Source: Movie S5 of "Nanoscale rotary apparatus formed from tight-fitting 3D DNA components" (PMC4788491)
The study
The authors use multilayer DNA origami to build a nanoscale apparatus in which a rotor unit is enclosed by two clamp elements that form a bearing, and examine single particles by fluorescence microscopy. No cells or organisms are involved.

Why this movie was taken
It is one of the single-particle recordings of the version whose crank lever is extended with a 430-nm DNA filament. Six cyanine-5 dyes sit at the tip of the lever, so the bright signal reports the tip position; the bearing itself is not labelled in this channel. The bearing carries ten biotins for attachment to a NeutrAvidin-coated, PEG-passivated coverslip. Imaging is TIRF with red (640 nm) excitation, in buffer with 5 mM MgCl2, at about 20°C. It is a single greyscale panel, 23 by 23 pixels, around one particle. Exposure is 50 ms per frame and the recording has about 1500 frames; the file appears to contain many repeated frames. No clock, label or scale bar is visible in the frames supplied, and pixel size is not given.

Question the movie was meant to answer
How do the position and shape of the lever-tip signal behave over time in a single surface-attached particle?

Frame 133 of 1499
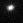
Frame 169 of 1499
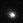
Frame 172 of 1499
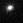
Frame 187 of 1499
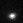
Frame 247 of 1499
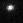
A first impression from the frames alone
The lever may cross mainly through one half of its orbit, swinging back and forth instead of rotating. Seen: when the tip's Cy5 signal is not confined to a sector, the extra light falls repeatedly on the same flank of the line joining the sectors. It trails from the far sector at 69, 104 and 172, and extends from the starting sector as a shoulder or haze at 241, 275 and 307. At 1169 the whole signal is displaced to that flank, and at 1204 a trail links the sectors there. The opposite flank is rarely lit (628, possibly 860). Inference: one half-orbit may be blocked or costly, so the lever would swing over about half a turn between two turning points. A surface contact, a clamp defect or a tilted mount could cause this. Notes 7-9 raised and then weakened a one-sided arc from single frames; the pooled frames make it worth testing again. Without fuel, one-sided routing need not mean directional motion.

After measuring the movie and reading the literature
DNA rotor swings through only one half-circle
In one recording of a DNA-built rotor, when the lever tip is caught between its two resting places it is almost always on the same side of its circle (167 of 174 blurred exposures), so it may swing back and forth like a windscreen wiper instead of turning fully.

The device is a DNA rotor in a DNA bearing, with a long lever whose dye-labelled tip reports its angle. If the lever could pass either way between two docking sites, blurred exposures should light both sides of its circle. Whether it ever completes a turn needs consecutive or faster exposures; I had every third one, so that test was not possible.

What can be counted is one-sided. Among 500 exposures of this single particle, 174 were unsettled and 167 of them had more light on the left. Forty-four caught both resting places lit in one exposure; 42 favoured the left and none was lit on the right alone. Deep inside each half, 106 exposures carried over a fifth of the light on the left and none did on the right. The circle through the settled spots has the same radius as that of the freely turning particle in Movie S4, where the same analysis lights both halves. The bias lasts through the recording and remains, weaker, with a symmetric ring and with equal boxes.

Some measurements go the other way. The right side holds about 5% of the light, more than simulated noise, and more in unsettled exposures than in settled ones; leakage from settled spots explains 3-5%, not surely all of it. Seven unsettled exposures favour the right. Three of the first reader's examples show no left signal. Rare right-hand visits are therefore possible.

Could the tip pass the right side unseen, above the illuminated layer? Even a tenth of the left side's use should give about 13 clearly dim exposures; there are none in 479. Very fast or rare crossings stay open.

The best reading is a lever diffusing to and fro on one side because the other is costly. The cause is untested: surface contact, deformed bearing and loose mount are all possible, and so is a pivoting bearing without docking. The dwell angle of about 151 degrees is too model-dependent to prove turning points.

The paper describes this particle as switching by 180-degree rotation, although its Fig. 3E arcs bend left. Its fig. S7 already labels other particles 'movement on a half circle', without discussion in the text. What is left as new is the count showing that the switching example also uses one side. It does not challenge the design: Movie S4 and fig. S9 show arcs all round. Without fuel, one route implies no directed motion.

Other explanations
1. Artefact of compression, background or PSF: the same pipeline gives a full ring in S4 and compact spots are nearly symmetric, although slightly left. About 4%.
2. Right half visited but out of the evanescent field (dark): if used as much as the left, about 124 of 479 exposures should fall below 0.7 of normal brightness; even at a tenth of that use about 13 should. Observed 0 of 479. About 4%; rare dark passages remain possible.
3. Right route used but too fast or too rare to register at 50 ms: not excluded; weak right light leaves room. About 12%.
4. Tilted or elliptical orbit: straight path fits worse and the radius matches S4; partial tilt possible.
5. Lever bending, or the whole bearing pivoting between surface contacts: not excluded, about 15%; compatible with a one-sided swing but not with rotor docking.

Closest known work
Nearest: PMC4788491 (source, opened). Same: fig. S7 names half-circle movement as a class for this device. Differs: it is not quantified or discussed, and the Fig. 3E switching particle is described as rotating by 180 degrees with no route given. New: the measurement that this switching particle uses one side.
PMC8654862 (passages opened): DNA camshaft, free version covers 360 degrees with preferred orientations; no half-orbit route in the passages read.
PMC9300469 (passages opened): engineered obstacles create six dwell positions with unbiased diffusion; barriers are designed.
PMC11066961 (passages opened): rotors with two intrinsic minima and slightly asymmetric landscape; no side reported closed in the passages read.

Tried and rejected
Straight path; rings centred on or left of the chord; dark right-side passages at equal use and at a tenth; frame repetition; dependence on bleaching; the reader's trails at 69, 104 and 172. S6 not used for routing. The search covers only openly licensed PMC papers; an earlier study of intrinsic rotor landscapes cited in PMC11066961 was not read.

